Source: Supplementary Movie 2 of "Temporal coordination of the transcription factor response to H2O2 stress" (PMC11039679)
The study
The authors expose cultured human cells to different amounts of hydrogen peroxide (H2O2) and follow stress-related transcription factors in single cells, by staining and by time-lapse fluorescence microscopy.

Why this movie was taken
It is one of four example movies, one per H2O2 dose. MCF7 human breast cancer cells received a single (bolus) addition of 80 µM H2O2 at the 20-minute timepoint. Left panel, labelled FOXO1: FOXO1-mVenus, tagged at its own gene; its position in cytoplasm or nucleus is the readout, nuclear being counted as active. Right panel, labelled p53: an added p53-mCherry reporter, whose brightness in the nucleus reports p53 level. Both panels are grey-scale. The line also carries a nuclear marker, H2B-ECFP, for which there is no labelled panel. Images were taken every 20 min for 24 h; the printed clock runs from 00:00:00 to 24:00:00. No scale bar is shown.

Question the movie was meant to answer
After this dose of H2O2, do FOXO1 location and p53 level change in individual cells, and if so when, and how do the two relate within the same cell?

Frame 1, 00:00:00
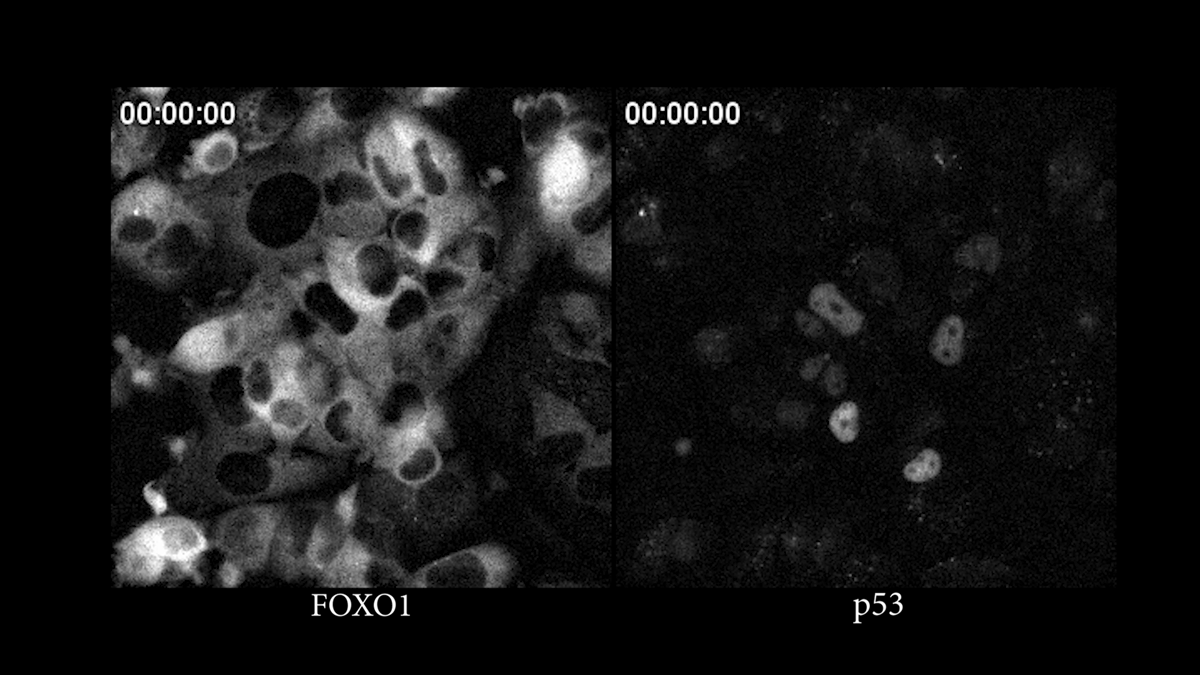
These MCF7 epithelial cells, growing as a crowded patch, carry two stress-responsive transcription factors that are normally restrained in different ways. From other work, growth-factor signalling through PI3K and AKT phosphorylates FOXO1, which then binds 14-3-3 proteins and is kept out of the nucleus, so its control is largely a matter of location and can switch within minutes. p53 is controlled mainly by amount: MDM2 ubiquitinates it for rapid degradation until damage-activated kinases such as ATM block that turnover. H2O2 can act on both, by altering kinase and phosphatase signalling and by damaging DNA, and the experiment asks which factor each cell engages, and when.

The peroxide has not yet been added, so this is the baseline. FOXO1 is mostly inactive: it fills the cytoplasm and leaves the nuclei as dark ovals, though a few nuclei are less clearly depleted, perhaps from cytoplasm lying above or below them. p53 is low in most cells, but four nuclei near the centre of the patch are already bright, with dark holes that are probably nucleoli. At least three of these cells clearly exclude FOXO1 from the nucleus, so high reporter p53 does not require nuclear FOXO1. Spontaneous p53 pulses, known in MCF7, or uneven reporter expression could explain them.

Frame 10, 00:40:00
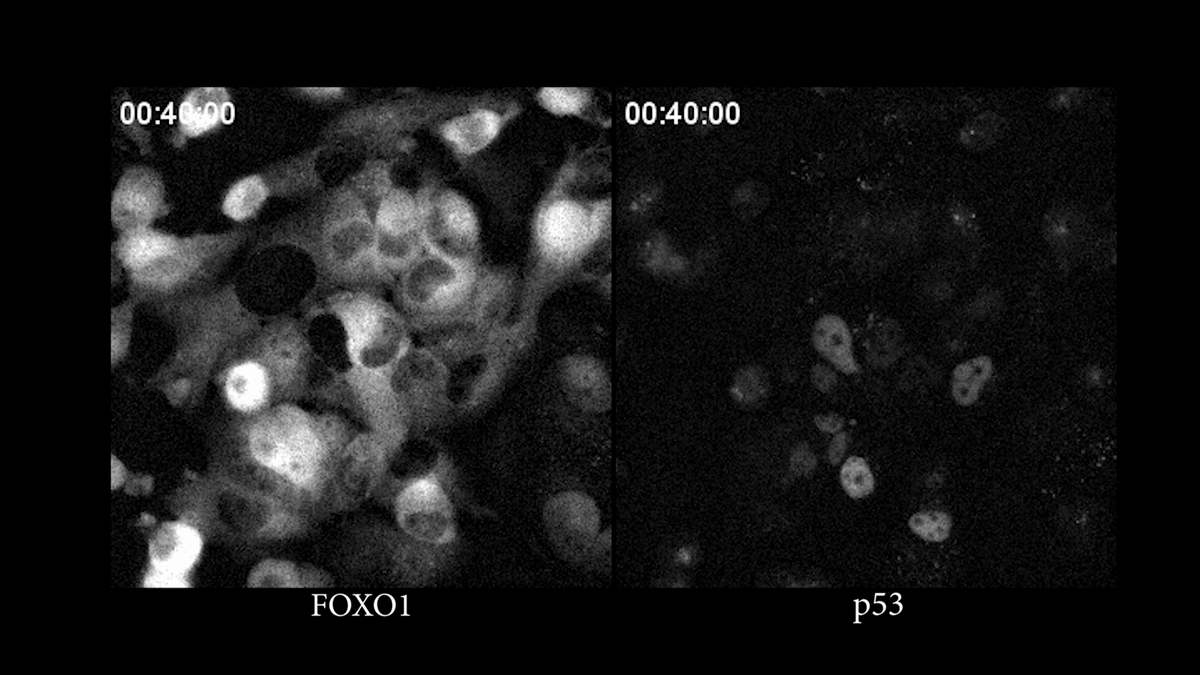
Within about 20 minutes of peroxide addition, FOXO1 begins to enter the nucleus in some cells, while p53 has not yet responded. Exclusion held up to the 20-minute image. Now, in the lower two p53-bright cells, nuclear FOXO1 has risen from about 0.3-0.4 to about 0.8 of the level in the surrounding cytoplasm. Neighbours differ: the upper-left and right-hand p53-bright cells still exclude it, and the very large nucleus stays clearly dark.

In the bright cluster at the patch's left side FOXO1 also covers areas where nuclei had stood out, but the field and probably the focal plane shifted at addition, so cytoplasm lying over nuclei could explain that. The p53 outlines stay sharp, which argues against blur in the p53-bright cells.

Such speed suits relocation of existing protein. In other cells, peroxide-activated JNK or MST1 promotes FOXO nuclear entry, while oxidised PTEN can favour AKT and oppose it; that balance may explain the split.

The same four nuclei dominate p53, without a clear rise. Stabilised p53 needs new synthesis to accumulate, so a lag is expected.

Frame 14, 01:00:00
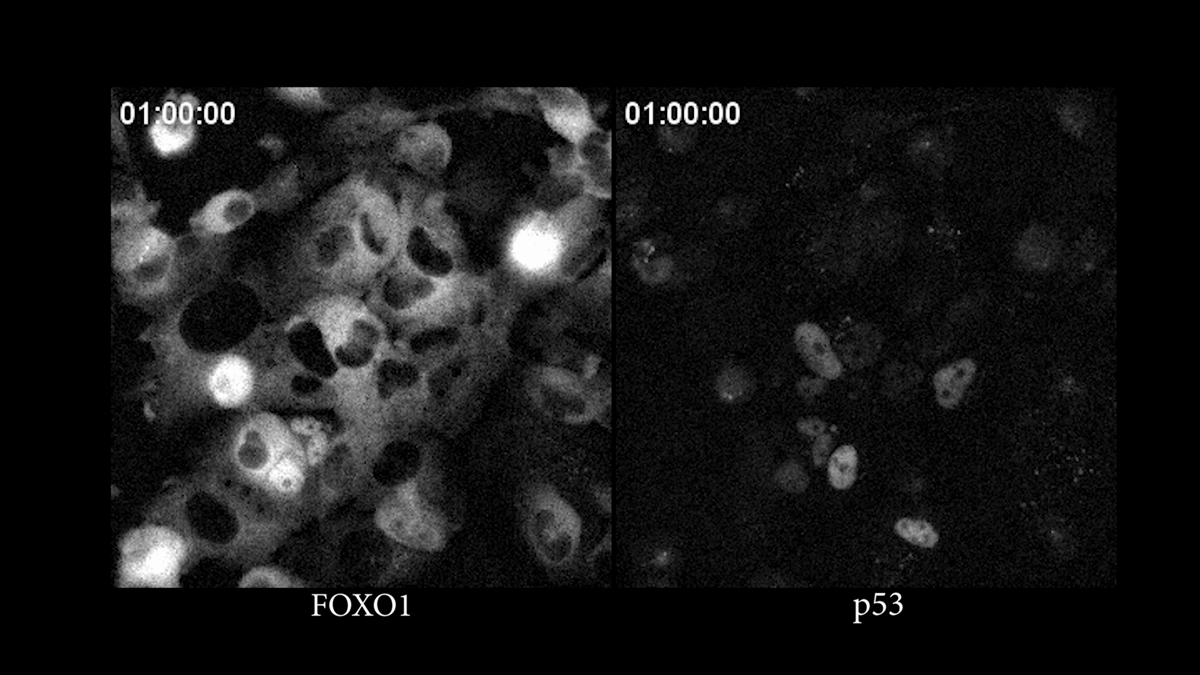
About 40 minutes after peroxide, the cells split more clearly over FOXO1: most still hold it in the cytoplasm, presumably because AKT and 14-3-3 retention persists, while a minority let it into the nucleus. In the p53-bright cell on the patch's right side, nuclear FOXO1 has climbed from about 0.2 of the cytoplasmic level before peroxide to about 0.6, with dark spots left at probable nucleoli. The lower two p53-bright cells are partly to fully level, at about 0.7 and 1.0. So entry starts as a gradual leak in these cells.

Two small nuclei beside the left cluster stand out brighter in FOXO1 than their immediate surroundings, and one nucleus in that cluster has filled while its neighbour is clearly dark. The focal plane is sharper now, so blur is a less likely cause, though cytoplasm overlying a nucleus remains possible.

p53 shows no clear rise. The upper-left p53-bright nucleus excludes FOXO1 sharply, which argues against signal bleed-through and shows that high p53 does not dictate FOXO1 location.

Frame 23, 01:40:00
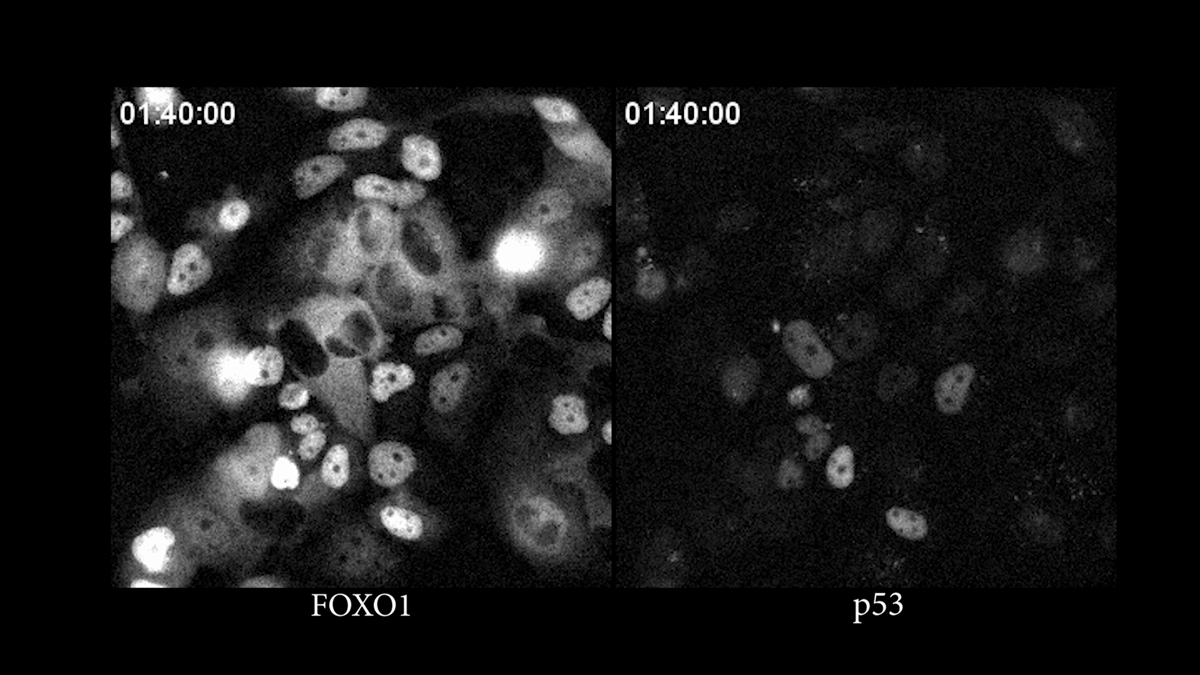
Most cells have now switched FOXO1 into the nucleus, 60 to 80 minutes after peroxide. Their nuclei fill except for dark spots, probably nucleoli, while the surrounding cytoplasm dims, as expected if existing protein relocates. Many enter by 01:20. The very large nucleus at the patch's left is still empty then; within one 20-minute step FOXO1 fills it to about twice the level left in its cytoplasm, which roughly halves. Thus the split I described at 01:00 was, for most cells, a difference in timing.

The delay and abruptness suggest that import overtakes export once a signalling threshold is crossed, perhaps through loss of AKT/14-3-3 retention, JNK or MST1 activity, or oxidant-impaired export; the movie cannot separate these.

p53 shows no general rise. Three of the original p53-bright cells now hold three to four times more FOXO1 in the nucleus than in the cytoplasm without a large p53 change, but the upper-left one, the upper-central group and the binucleate cell at lower right still exclude it. Below the upper-left p53-bright cell, one small nucleus has shrunk and brightened in both reporters, so its p53 gain may be compaction, possibly early injury.

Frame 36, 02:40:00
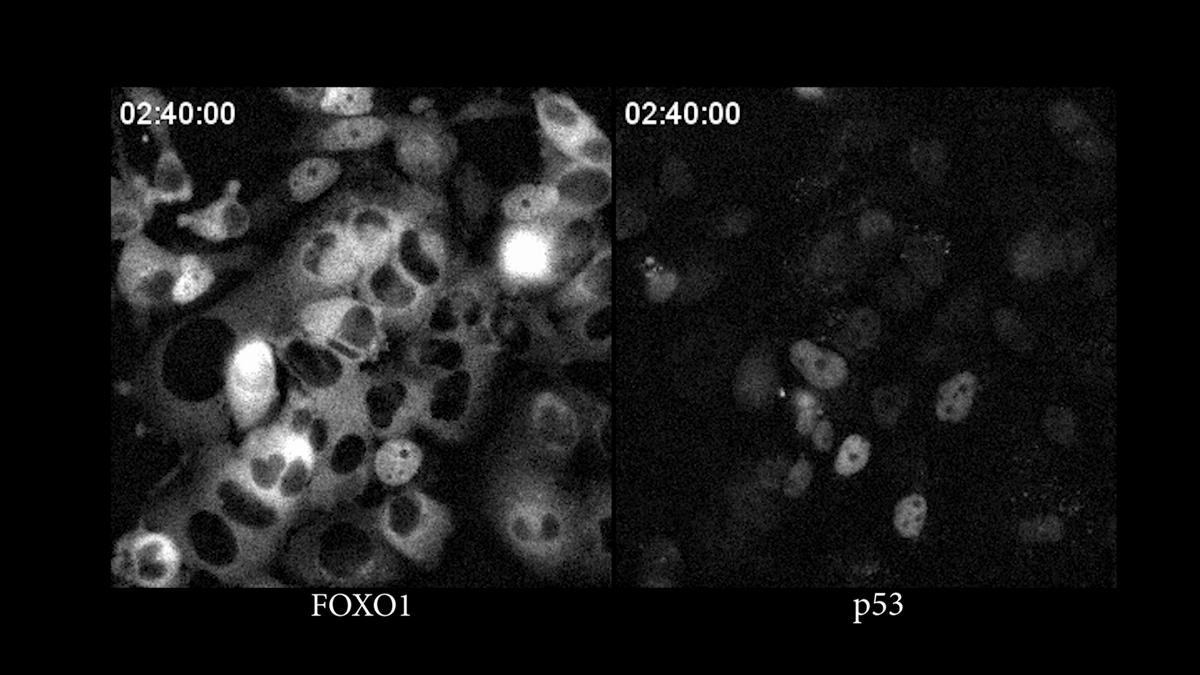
FOXO1 is now leaving the nucleus in most cells, so its first response to this dose is a pulse. The very large nucleus at the patch's left is empty again by 02:00, one image after filling; many others clear by 02:20. Cytoplasm brightens around the emptied nuclei, favouring export over degradation. Two late responders at the lower edge concentrate FOXO1 in the nucleus at 02:00, then lose it by 02:20 and 02:40. Staggered timing therefore applies to exit too, and a few cells, such as one round nucleus at lower centre and an elongated cell at upper left, still retain it.

Probably cellular peroxidases and catalase have cleared much of the peroxide, letting AKT phosphorylation and 14-3-3 retention recover; the movie measures neither.

Three p53-bright cells took FOXO1 in and now exclude it without an obvious p53 change. Most other cells are still low, but the first p53 rises have begun: one nucleus at the top of the upper-central group is distinct by 02:40, and the binucleate cell at lower right is brightening. Neither cell clearly admitted FOXO1 in any image, so a nuclear FOXO1 phase is not required before p53 rises.

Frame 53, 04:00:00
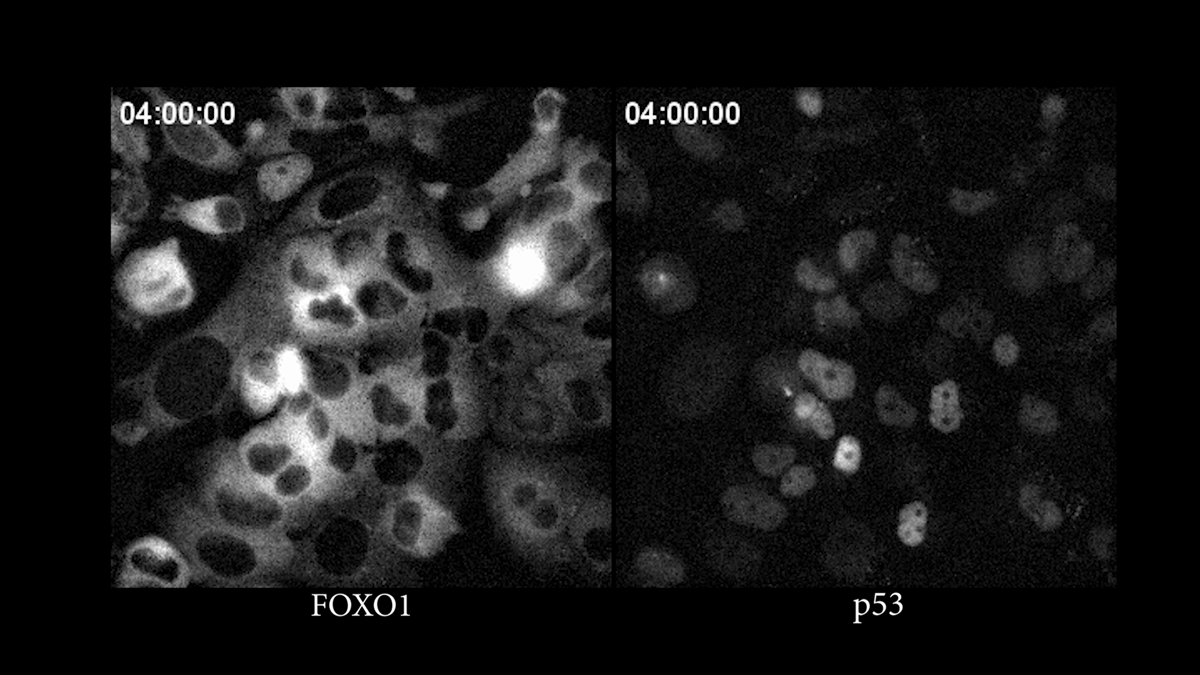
Many cells are now accumulating p53 while FOXO1 is out of their nuclei, so in cells that showed both responses they come in sequence. Nuclei in the upper part of the patch, at its lower left and toward its right emerge between about 03:00 and 03:40 and are clear by 04:00, more than 3 hours after peroxide. Lower-left nuclei were already well outlined by FOXO1 exclusion, so focus alone does not explain the gain. Even the very large nucleus is faintly p53-positive by 04:00.

Probably DNA damage signalling through ATM and CHK2 has weakened MDM2-driven degradation, and newly made p53 is building up; neither step is imaged. This gradual build-up fits the lag I expected.

The sequence is not universal: the upper-central group and the binucleate cell at lower right, which never clearly admitted FOXO1, are among the earliest to gain p53. At the other extreme, the round lower-centre cell releases FOXO1 only between 03:20 and 03:40 and stays low in p53, and the elongated upper-left cell keeps FOXO1 nuclear with little p53. Cells that hold FOXO1 longest are therefore the last to raise p53, although uneven reporter expression may contribute.

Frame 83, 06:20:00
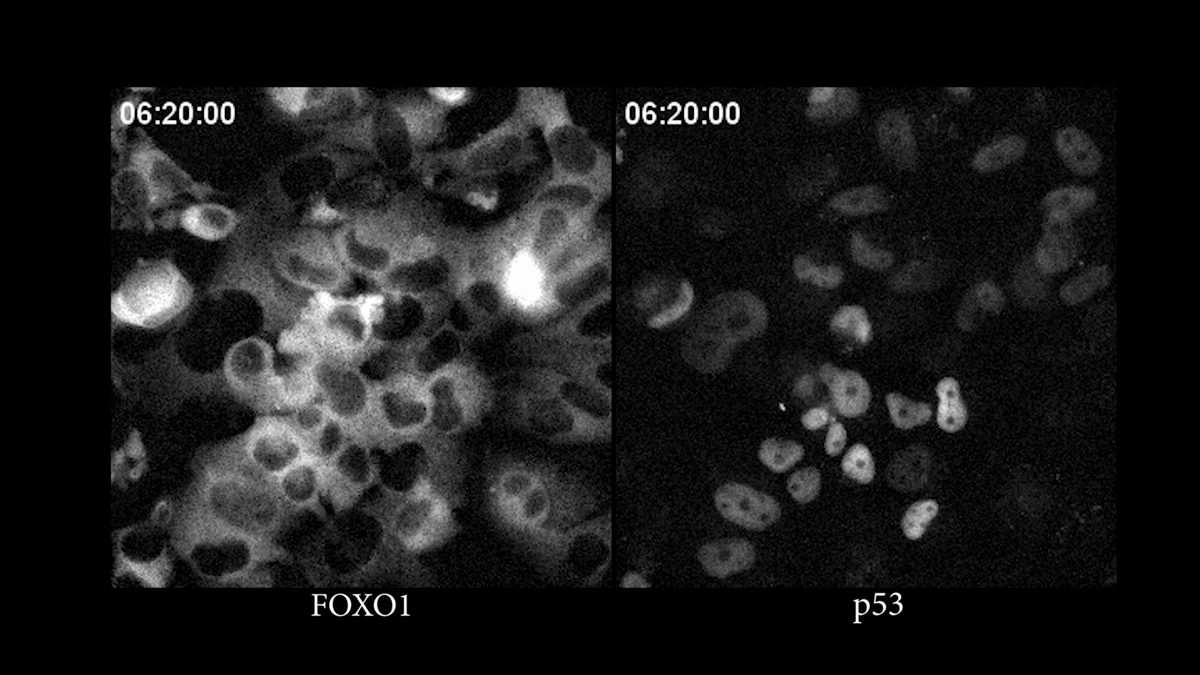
The p53 response has spread through much of the patch and peaks around 05:20-06:00, at roughly three times the starting summed nuclear signal, while FOXO1 stays out of the nucleus. Nuclei at the lower left, upper edge and upper right brighten gradually over several images, and the lower-left group approaches the original p53-bright cells. The very large nucleus at left is clearly outlined by 04:20 and keeps brightening to 06:20 with its FOXO1 exclusion intact. This steady rise suits synthesis outpacing weakened MDM2-driven turnover, probably from persistent damage signalling.

The earliest risers are already turning off. The binucleate cell at lower right and the cell above it peak around 03:20-04:40 and are faint by 05:20-06:00, and some upper-central nuclei start to fade by 06:20.

Late cells fit the same order. The round lower-centre cell, which released FOXO1 at 03:40, begins to gain p53 from about 05:20. The upper-left holdout releases FOXO1 between 05:00 and 05:20 and is still faint in p53 at 06:20. FOXO1 exit therefore does not bring p53 up at once.

A few p53-rich nuclei look less sharply emptied of FOXO1, but overlying cytoplasm could explain that; there is no clear second entry.

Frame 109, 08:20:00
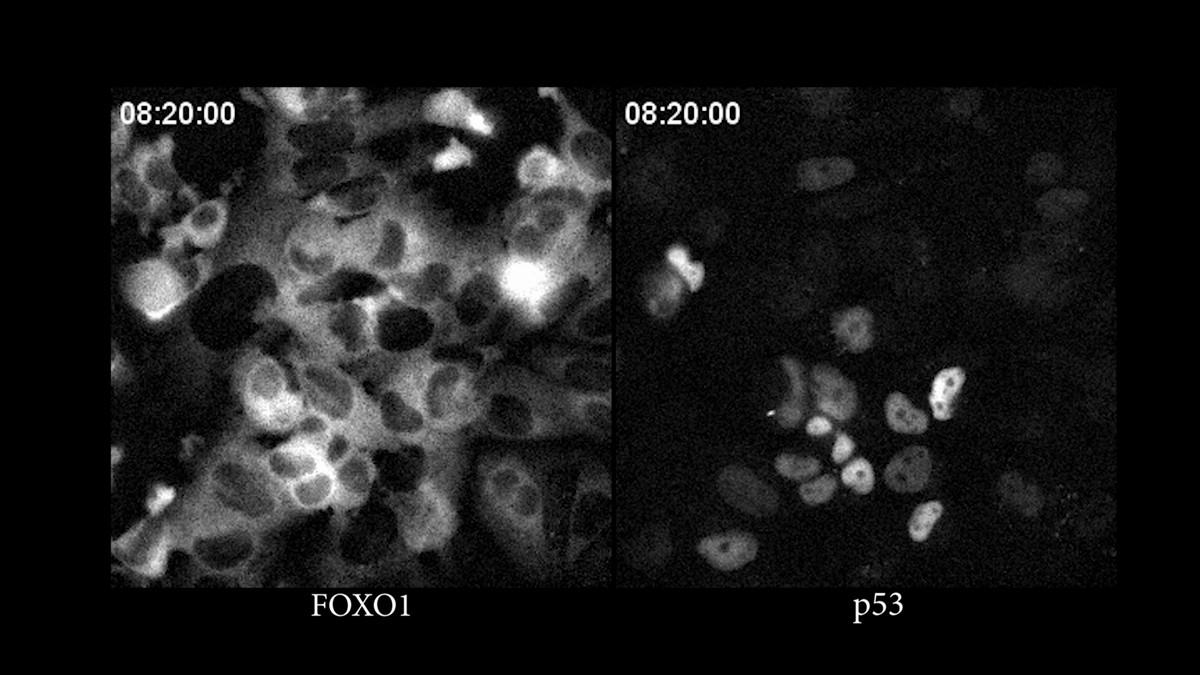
Many cells are now ending their p53 rise, so in them the second phase is also a pulse. Most upper and right-hand nuclei fade between 06:40 and 07:20, and the very large left nucleus drops from near its peak at 06:40 to almost blank by 07:20. It still excludes FOXO1 sharply, so focus loss alone cannot explain the fading. Probably p53-induced MDM2, helped by WIP1 damping ATM signalling, has restored degradation, a feedback known to produce p53 pulses in MCF7 cells.

The two cells that held FOXO1 longest instead rise only now. The round lower-centre nucleus roughly doubles in p53, and the upper-left holdout, emptied of FOXO1 by 05:20, gains p53 from 06:40 and is bright by 08:00. A late FOXO1 exit is thus followed by a late p53 pulse. FOXO1 stays largely cytoplasmic, so falling p53 does not require its return; the central cluster stays bright.

At far left, a p53-bright crescent nucleus wraps a rounded FOXO1-bright cell that has its own dimmer nucleus, moves around its edge and then begins to round up at 08:00-08:20. It probably belongs to a separate cell pressed against the first. A p53-rich, FOXO1-bright cell at the centre blebs until 08:00, then largely smooths, so its blebbing need not mean death.

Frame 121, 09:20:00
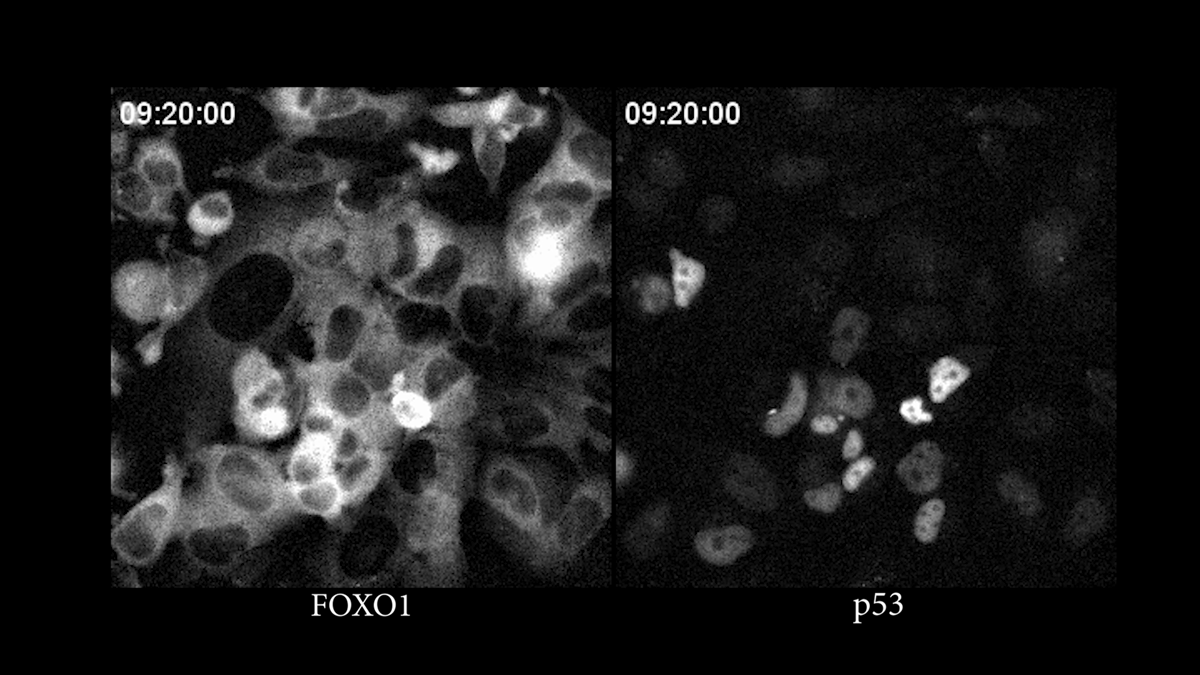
P53 keeps falling in most cells that had raised it, now including part of the central cluster, while one p53-rich cell appears to be dying. The left nucleus of the small-celled cluster fades from 08:40 and is barely visible by 09:20, its lower-left neighbours dim too, and the central blebbing cell loses about half of its peak p53, all of which fits restored MDM2-driven turnover. The late-rising lower-centre nucleus is still bright. FOXO1 stays cytoplasmic in most cells, including around the very large left nucleus, with no coordinated second entry.

Just right of the cluster, a cell that excluded FOXO1 at 08:20 loses that dark nuclear outline by 08:40, then rounds up. Its p53 nucleus shrinks by 09:00 and becomes compact and lobed by 09:20, beside an intensely FOXO1-bright body. This looks like apoptosis; compaction probably explains both brightness gains. One death cannot show that p53 caused it, since its bright right-hand neighbour stays intact.

At far left, the p53-bright nucleus draws away from the rounded cell it had wrapped, so the two are separate cells.

